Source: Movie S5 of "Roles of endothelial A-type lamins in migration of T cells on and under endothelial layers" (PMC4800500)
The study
The authors use siRNA against LMNA to lower A-type lamins, and so nuclear stiffness, in mouse endothelial cells (bEnd.3 line), and compare how T cells move on top of and underneath the endothelial layer.

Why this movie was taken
It is the control siRNA condition, normal lamin levels, for T cells that have already passed through the layer and are moving beneath it. The endothelial cells form a confluent layer on a nanogrooved surface, treated with TNF-α and SDF-1α. Green: activated mouse DO11.10 T cells (CFSE label). Gray: endothelial nuclei (Hoechst 33342). The endothelial cytoplasm is not labelled. Single panel, time-lapse fluorescence. A yellow arrow in the frames points to a green cell. The printed clock (mm:ss) runs from 00:00 to 05:45 over 24 frames, about 15 s apart if evenly spaced (the text says 20 s). Scale bar 10 µm.

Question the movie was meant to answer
When a T cell under the endothelial layer meets an endothelial nucleus, what happens to the T cell's path and speed, and to the shape of the nucleus?

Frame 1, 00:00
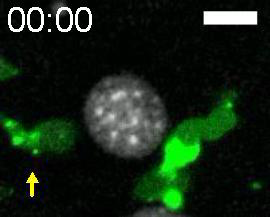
A T cell that has crossed the endothelium crawls in a tight gap, with the endothelial basal membrane above and the nanogrooved substrate below. In other work, TNF-α raises endothelial adhesion molecules such as ICAM-1 and VCAM-1, while SDF-1α signals through CXCR4 to promote T cell adhesion and motility; actin polymerization pushes the T cell front and myosin contraction pulls in its rear. The endothelial nucleus is the stiffest large body over this gap, and A-type lamins provide much of that stiffness. With lamins normal here, the test is whether the nucleus yields to the T cell or makes it slow or turn.

The arrowed T cell has not yet reached the central nucleus: about 2 µm separates them. Its broad, faint CFSE body faces the nucleus, and a narrow, brighter, knobby end lies on the far side, so it is probably polarized toward the nucleus with a uropod behind, though one frame cannot prove direction. The faint part is probably flattened thin. The nucleus is nearly round, about 15 µm across, with a smooth outline and the bright heterochromatin clusters typical of mouse cells. Other T cells crowd its opposite flank, one bent and constricted along its length, yet the nucleus shows no obvious dent there.

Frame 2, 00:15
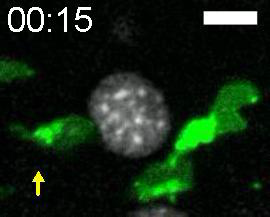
The arrowed T cell has reached the nucleus, and the nucleus is beginning to yield. The cell's faint front advances about 3–4 µm in 15 s, roughly 14 µm/min, while its bright rear follows and leaves a thin tail; this supports the earlier reading of a front facing the nucleus and a uropod behind. Actin-driven protrusion and myosin-driven rear retraction probably power this step.

The nuclear border facing the T cell, smoothly rounded before, is now pressed in by a little under 1 µm, flat to slightly concave. The chromatin clusters shift together by about 0.8 µm away from the T cell, somewhat more on the contact side than on the far side, while a stranded CFSE fragment stays exactly in place, so stage drift is unlikely. The T cell is probably pushing and denting the nucleus at once.

On the opposite flank, T cells pull away, the brightest moving about 5 µm and trailing a narrow tether. Their departure may also free the nucleus to move that way. Slowing or turning of the arrowed cell cannot yet be judged.

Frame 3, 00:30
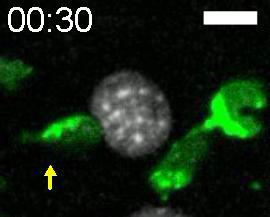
The arrowed T cell is now pressing into the nucleus and slowing at the front. Its leading edge gains only about 1 µm, against 3–4 µm in the previous interval, while the bright rear still advances nearly 2 µm, so the cell shortens against the obstacle. Rear contraction probably continues while the nucleus resists the front.

The contact site is now a clear, shallow notch. Chromatin clusters nearest the T cell shift by up to about 0.4 µm, whereas those on the far side and the far border hardly move. This favours local denting over the nucleus being pushed along whole, and weakens the idea that the departing T cells freed it to move. The arrowed cell has not clearly turned.

Away from this obstacle, the lower T cell extends its faint front several micrometres past the nucleus's flank without visibly denting it. The brightest material pulls farther away behind two faint lobes, probably the forked front of the same cell, although overlapping cells remain possible.

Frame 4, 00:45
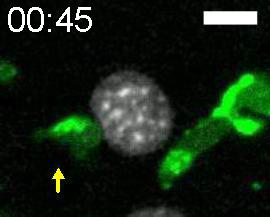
The arrowed T cell has stalled at the nucleus and is probably starting to search for a way around it. Its front gains no clear distance at the contact, while its bright rear still closes in by about 1.5–2 µm, so the cell keeps shortening. A faint lobe now spreads about 2 µm sideways along the nuclear border, away from the original heading. Actin protrusion may be continuing where resistance is lower, but cytoplasm squeezed sideways by rear contraction could look the same.

The nuclear dent does not deepen: it stays just under 1 µm, if anything slightly shallower, and the chromatin clusters barely shift. The nucleus is probably now holding the T cell's push, or the push is already easing; force itself is not measured here.

The lower T cell, passing beside the nucleus, advances about 3–4 µm at both ends, so the stall is local to the obstacle. Ahead of it, the brightest material separates into two arms joined by a narrow neck, which still fits either one forked cell or two overlapping cells.

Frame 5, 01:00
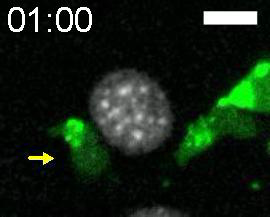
The arrowed T cell has turned at the nucleus and now moves along its edge. The sideways lobe has become the leading front, advancing about 4 µm in 15 s, close to its pre-contact speed, and the bright rear is swinging into line behind it, so the cell axis rotates by roughly 60–70°. This favours real protrusion over passively squeezed cytoplasm. Actin assembly has probably shifted to the less resisted side, while the tail continues to retract.

The nucleus springs back as the T cell eases off the original contact: the dent shrinks from just under 1 µm to about 0.3 µm within 15 s, and the chromatin clusters shift by nearly 0.4 µm, partly back toward the T cell. Such a fast recovery fits a mostly elastic nucleus, as expected with normal lamins.

The T cell on the far flank, unobstructed, brings its rear forward about 6 µm, leaving a small fragment behind. Ahead of it, the two bright arms have gathered into one compact body, favouring a single forked cell that withdrew one arm, although overlap still obscures the boundaries.

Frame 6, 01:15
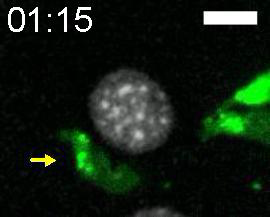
The arrowed T cell is now steering around the nucleus at full speed. Its faint front advances about 6–7 µm in 15 s, roughly 25 µm/min and faster than before contact, and swings back toward its original heading, so the cell bends around the nuclear flank. The bright rear follows and stretches into a beaded strand, while the tail tip moves only about 2 µm. Protrusion is therefore outrunning retraction, and the cell lengthens again after its compression. Probably the front extends freely while the rear adhesions release more slowly.

An unlabelled gap of nearly 2 µm separates the T cell from the nucleus, so it no longer seems to be pushing there. The dented side of the nucleus has rounded out again to within the limits of detection, and its chromatin clusters do not shift. The dent has thus largely relaxed within about 30 s of the stall.

The T cell beyond the far flank withdraws its rear another 6–7 µm. A dark gap now separates most of its body from the brightest one, supporting two distinct cells, although a faint strand still bridges them.

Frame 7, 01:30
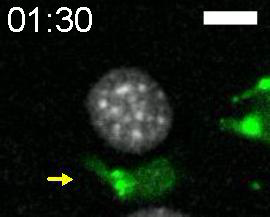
The arrowed T cell is now past its original contact site, and its rear has caught up. Its front advances about 7 µm in 15 s, close to 28 µm/min, while its bright rear moves 8–9 µm and gathers from a beaded strand into a compact mass. The tail tip, which lagged before, now moves about 6 µm. Rear adhesions have probably released, letting myosin contraction pull the rear in. The front rounds into a broad lobe between this nucleus and the one below, with a thin unlabelled gap on the central nucleus's side, so it seems to squeeze past neither visibly.

The central nucleus's chromatin clusters shift together by about 0.3–0.5 µm toward the side the T cell vacated. This could be slow elastic recoil or small nuclear drift.

The brightest distant T cell withdraws about 4–5 µm, trailing a tether whose end is now free of its neighbour. That further supports two cells, although faint signal still joins them farther forward.

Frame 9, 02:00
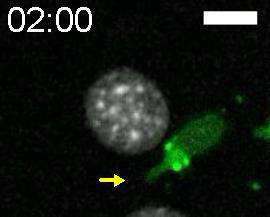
The arrowed T cell is clearing the nucleus by curving around its flank, and it does so without losing speed. Its front covers about 13 µm in 30 s, roughly 26 µm/min. It first swings by about 45° to hug the nucleus, then extends straight ahead, so the cell changes from bent to elongated. The bright rear and thin tail keep pace at 5–8 µm per 15 s, so contraction and release of rear adhesions are probably now well coupled to protrusion.

The T cell's side comes right up to the nuclear border as it passes, but carves no dent. The chromatin clusters and both borders move together by about 0.3 µm, after allowing for a small frame shift of a stranded CFSE fragment. The movement runs back toward the side where the T cell first pushed. It continues the return that began in the previous interval, before this contact, so slow recoil of the whole nucleus is the likelier reading; a nudge from the passing cell would point the same way and cannot be excluded.

The distant T cells retreat further, one leaving its tether bead behind as a fragment, probably torn off at a lasting adhesion.

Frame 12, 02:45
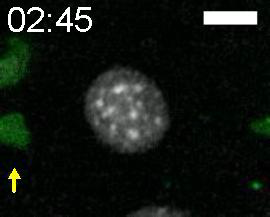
The arrowed T cell has escaped the nucleus and runs on unobstructed. Its tail lurches forward by about 11 µm in the first 15 s, roughly 45 µm/min, then advances about 4 and 6 µm in the next two, so the encounter cost it only a brief stall and a detour. During the lurch its rear splits into two bright arms and then gathers again, probably as separate adhesions release and myosin contraction pulls them in. The nearby CFSE bead leaves its place as the cell arrives: one fragment appears about 3 µm away and is then gone, so the bead may have been swept along or taken up.

The nucleus is left nearly round, with no lasting dent. Its chromatin clusters move together, about 0.6 µm farther back toward the side the T cell first pushed from. This cancels the displacement made along that heading, which fits elastic recoil of the whole nucleus. A sideways displacement of about 1.2 µm, built up mostly during the encounter, has not been recovered.

A second test begins: two new T cells arrive on the side where the first approached. The newly arrowed lower one advances about 5 µm in the last 15 s, still about 10 µm short of the nucleus.

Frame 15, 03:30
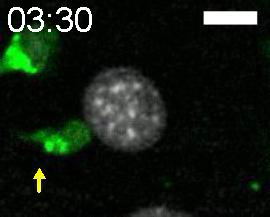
The second T cell has met the nucleus and is repeating the first cell's response: it slows at the front, shortens, and begins to turn. Its faint front advanced about 5 µm in each of the first two 15 s intervals, roughly 20 µm/min, then only about 1 µm on reaching the nuclear border. The bright rear and tail still moved about 3 µm in that last step. Myosin contraction probably keeps pulling in the rear while the nucleus resists the front. The leading lobe has rounded up and spread about 2 µm sideways along the nuclear edge, perhaps the start of a detour.

The nucleus has no clear notch yet. Its chromatin clusters shift by less than 0.5 µm, but stranded debris shifts nearly as much, so this is mostly frame jitter.

The upper T cell also stalls, its bright rear reorienting, about 5 µm short of the nucleus. T cells can therefore pause without visible nuclear contact, so the contact explanation needs care.

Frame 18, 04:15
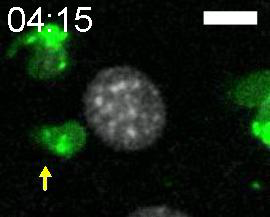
The second T cell has stalled at the nucleus for 45 s without pushing past it. Its front gains less than 0.5 µm, then withdraws by about 1 µm, opening a narrow unlabelled gap at the nuclear border. The tail moves up about 2 µm, mostly in the last 15 s, so the cell shortens and rounds. Protrusion has probably weakened while myosin contraction continues. The sideways spread I read as a possible turn has not developed. The nucleus shows no notch and its chromatin clusters barely shift, so it yields less visibly than to the first cell.

The upper T cell turns sharply without touching the nucleus. Its faint front edges forward, then heads along the nuclear side, while its bright rear sweeps about 7 µm round behind and the axis rotates roughly 80–90°. Unlabelled endothelial structures, the grooves or spontaneous repolarization could explain this.

On the opposite flank, at least one T cell enters with a faint lobe leading, advancing about 5 µm in the last 15 s.

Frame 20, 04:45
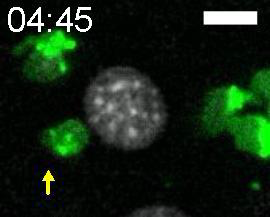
The second T cell remains stalled beside the nucleus and has rounded up further. Its front gains only about 0.5 µm while its rear draws in by about 1.5–2 µm, and its bright mass disperses into smaller patches. It is probably losing front–rear polarity, with weak protrusion and continuing contraction. The nucleus again shows no clear notch or chromatin shift, so the arrested cell is probably exerting little force on it.

The upper T cell has paused after turning: its front gains only about 0.5 µm and its bright rear gathers into several knobs.

On the opposite flank, two bright T cells are now distinguishable. The leading one advances its faint front about 5 µm in 15 s, then only about 1 µm, while its bright rear closes in by roughly 3 µm. It slows about 6 µm short of the visible nucleus, again showing that slowing does not require nuclear contact. Its neighbour spreads a broad lobe that overlaps or touches it, so crowding may contribute.

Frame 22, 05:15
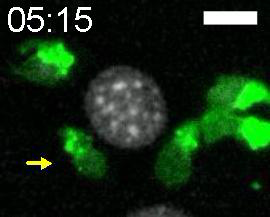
The second T cell has broken its stall by repolarizing and is now going around the nucleus rather than past it. It stays nearly in place for the first 15 s, with only small bulges on its lower edge, then sends a broad, faint front about 6 µm between the two nuclei. Its bright material gathers at the opposite end, making a new rear and turning the axis by roughly 90°. Actin protrusion and myosin contraction have probably reorganized around this new axis, along nearly the same route the first cell took. The nucleus stays round and un-notched, and its chromatin shifts only at jitter level.

On the opposite flank, the leading T cell resumes quickly, its rear moving about 4 µm and then 8 µm. It turns alongside the nucleus across an unlabelled gap, so turning does not require visible contact. The pause I linked to crowding was brief, and two followers advance behind it. The upper T cell still draws in its rear without clear forward progress.

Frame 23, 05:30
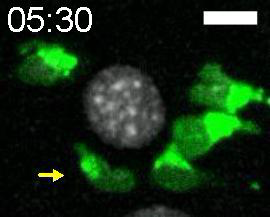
The second T cell's new polarity has held, and it is now moving around the nucleus at full speed. Its faint front advances about 5–6 µm in 15 s, roughly 20 µm/min, and its bright rear keeps pace while the tail follows by about 4 µm. Actin protrusion and myosin-driven retraction are probably coupled again. The body bends as the front curves around the nuclear flank, into the space between the two nuclei, yet a gap of about 3 µm separates it from the central nucleus, so visible nuclear contact is not steering it. It stays on ground the first T cell covered, so the unlabelled endothelial cell could be guiding both: in related work under endothelium on flat glass, T cells shared paths set by endothelial focal adhesions (PMC5810271). The nucleus stays round, its chromatin shifting only about 0.3 µm.

On the opposite flank, the leading T cell brings its rear in by about 5 µm while its front gains only about 0.5 µm, so it shortens and widens between the two nuclei. The follower just behind closes on its rear at 20–25 µm/min, staying about 1–1.5 µm from the nucleus. The other follower forks its front, perhaps probing two paths. The upper T cell remains nearly stationary.

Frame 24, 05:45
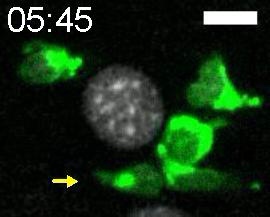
The second T cell is still skirting the nucleus and now runs up against another T cell. Its front advances about 5 µm in 15 s (roughly 20 µm/min) until it abuts the rear of the leading T cell from the opposite flank, while its own bright rear and tail come in by 6–7 µm and the bent body straightens. Myosin contraction is probably still well coupled to protrusion. The cell stays 3–4 µm to the side of the nucleus, which remains round and un-notched, and it is about halfway along this flank, so its detour is under way but not finished.

The leading T cell from the opposite flank turns away from this newcomer: its faint front extends about 6 µm back toward the side it entered from, leaving its bright rear beside the newcomer's front. Crowding could have prompted this, but spontaneous repolarization is possible. The follower's rear closes in about 5 µm against a front gain of only 1–2 µm, so it rounds up with its edge now at the nuclear border, without a visible dent; its brighter cytoplasm wraps a dim center that may be its own nucleus.

Overall, at normal lamin levels, the first cell dented the nucleus only shallowly and briefly, and both tracked cells stalled and then detoured. Turns without visible nuclear contact mean the nucleus cannot explain every one.

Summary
T cells crawl beneath the endothelium in a tight gap. Actin protrusion probably drives their faint leading fronts, and myosin contraction draws in their bright, uropod-like rears. The endothelial nucleus is a stiff obstacle over this gap.

The first tracked T cell reached the nucleus at 00:15 and pressed its near side in. It then shortened as its front slowed and its rear kept coming (00:30–00:45). A sideways lobe became the new front by 01:00, and the cell curved around the flank at about 25–30 µm/min (01:15–02:00). The dent, about 1 µm at its deepest, shrank to about 0.3 µm by 01:00 and was gone by 01:15–01:30.

The second T cell stalled at the nuclear border from about 03:30 and rounded up by 04:45. It repolarized at 05:15 and followed the first cell's route until it met another T cell at 05:45, about halfway along the flank. The nucleus stayed un-notched. Meanwhile, other T cells paused or turned across unlabelled gaps, so the unlabelled endothelial cytoplasm, its focal adhesions, the grooves, crowding or spontaneous repolarization may also steer them. In related work on flat glass, T cells under endothelium shared paths set by endothelial focal adhesions (PMC5810271).

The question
On meeting the nucleus, both tracked T cells slowed almost to a stop, turned and headed around it, then recovered or exceeded their approach speed of about 14–20 µm/min. The first stall lasted roughly 30 s (00:30–00:45, turn at 01:00) and the second well over a minute (03:30–05:00, turn by 05:15). The nucleus dented shallowly once (00:15–00:45), rebounded within about 30 s, and otherwise stayed nearly round. No tracked T cell visibly passed beneath it.

The movie answers partly. The sequence is clear for two cells around one nucleus, but turns without contact (04:15, 05:15) weaken causality, and nuclear height is not visible. In the paper's LMNA-siRNA movie, one nucleus behaves differently: it bends into a crescent around the T cell, lengthens from about 16 to 20 µm, and keeps a concavity of roughly 2 µm for minutes while the T cell stays lodged there. That fits a softer nucleus, but it is one example, and that nucleus starts out more elongated.

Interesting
First, the nucleus is displaced as well as dented. Relative to a stationary CFSE fragment, it moved about 1 µm along the first T cell's heading by 00:45–01:15 and returned by 02:45, like a body on an elastic tether. At right angles it crept about 1.9 µm over the movie and did not return; the creep paused at 02:15–03:00, when no T cell lay within about 5 µm, and resumed as the second arrived. The shifts are fairly certain; T cells as the cause are only suggested, since the endothelial cell could move its own nucleus. Tracking nuclei with and without T cells, or after disrupting LINC-complex anchorage, would test this.

Second, the second T cell rounds up before making a new front (04:45–05:15), whereas the first converts a side lobe directly. Blocked cells may have two escape modes. Confidence is low, with one example each. F-actin and myosin reporters across many encounters would show this.

Third, T cells leave CFSE fragments and tethers (01:00, 02:00). These could be membrane torn from slow-releasing rear adhesions; on ICAM-1, T cells with impaired release of LFA-1 adhesions elongate and shed them behind (PMC2994845). Shedding is fairly likely, its mechanism uncertain. A membrane label plus calpain, LFA-1 or myosin inhibition would test it.

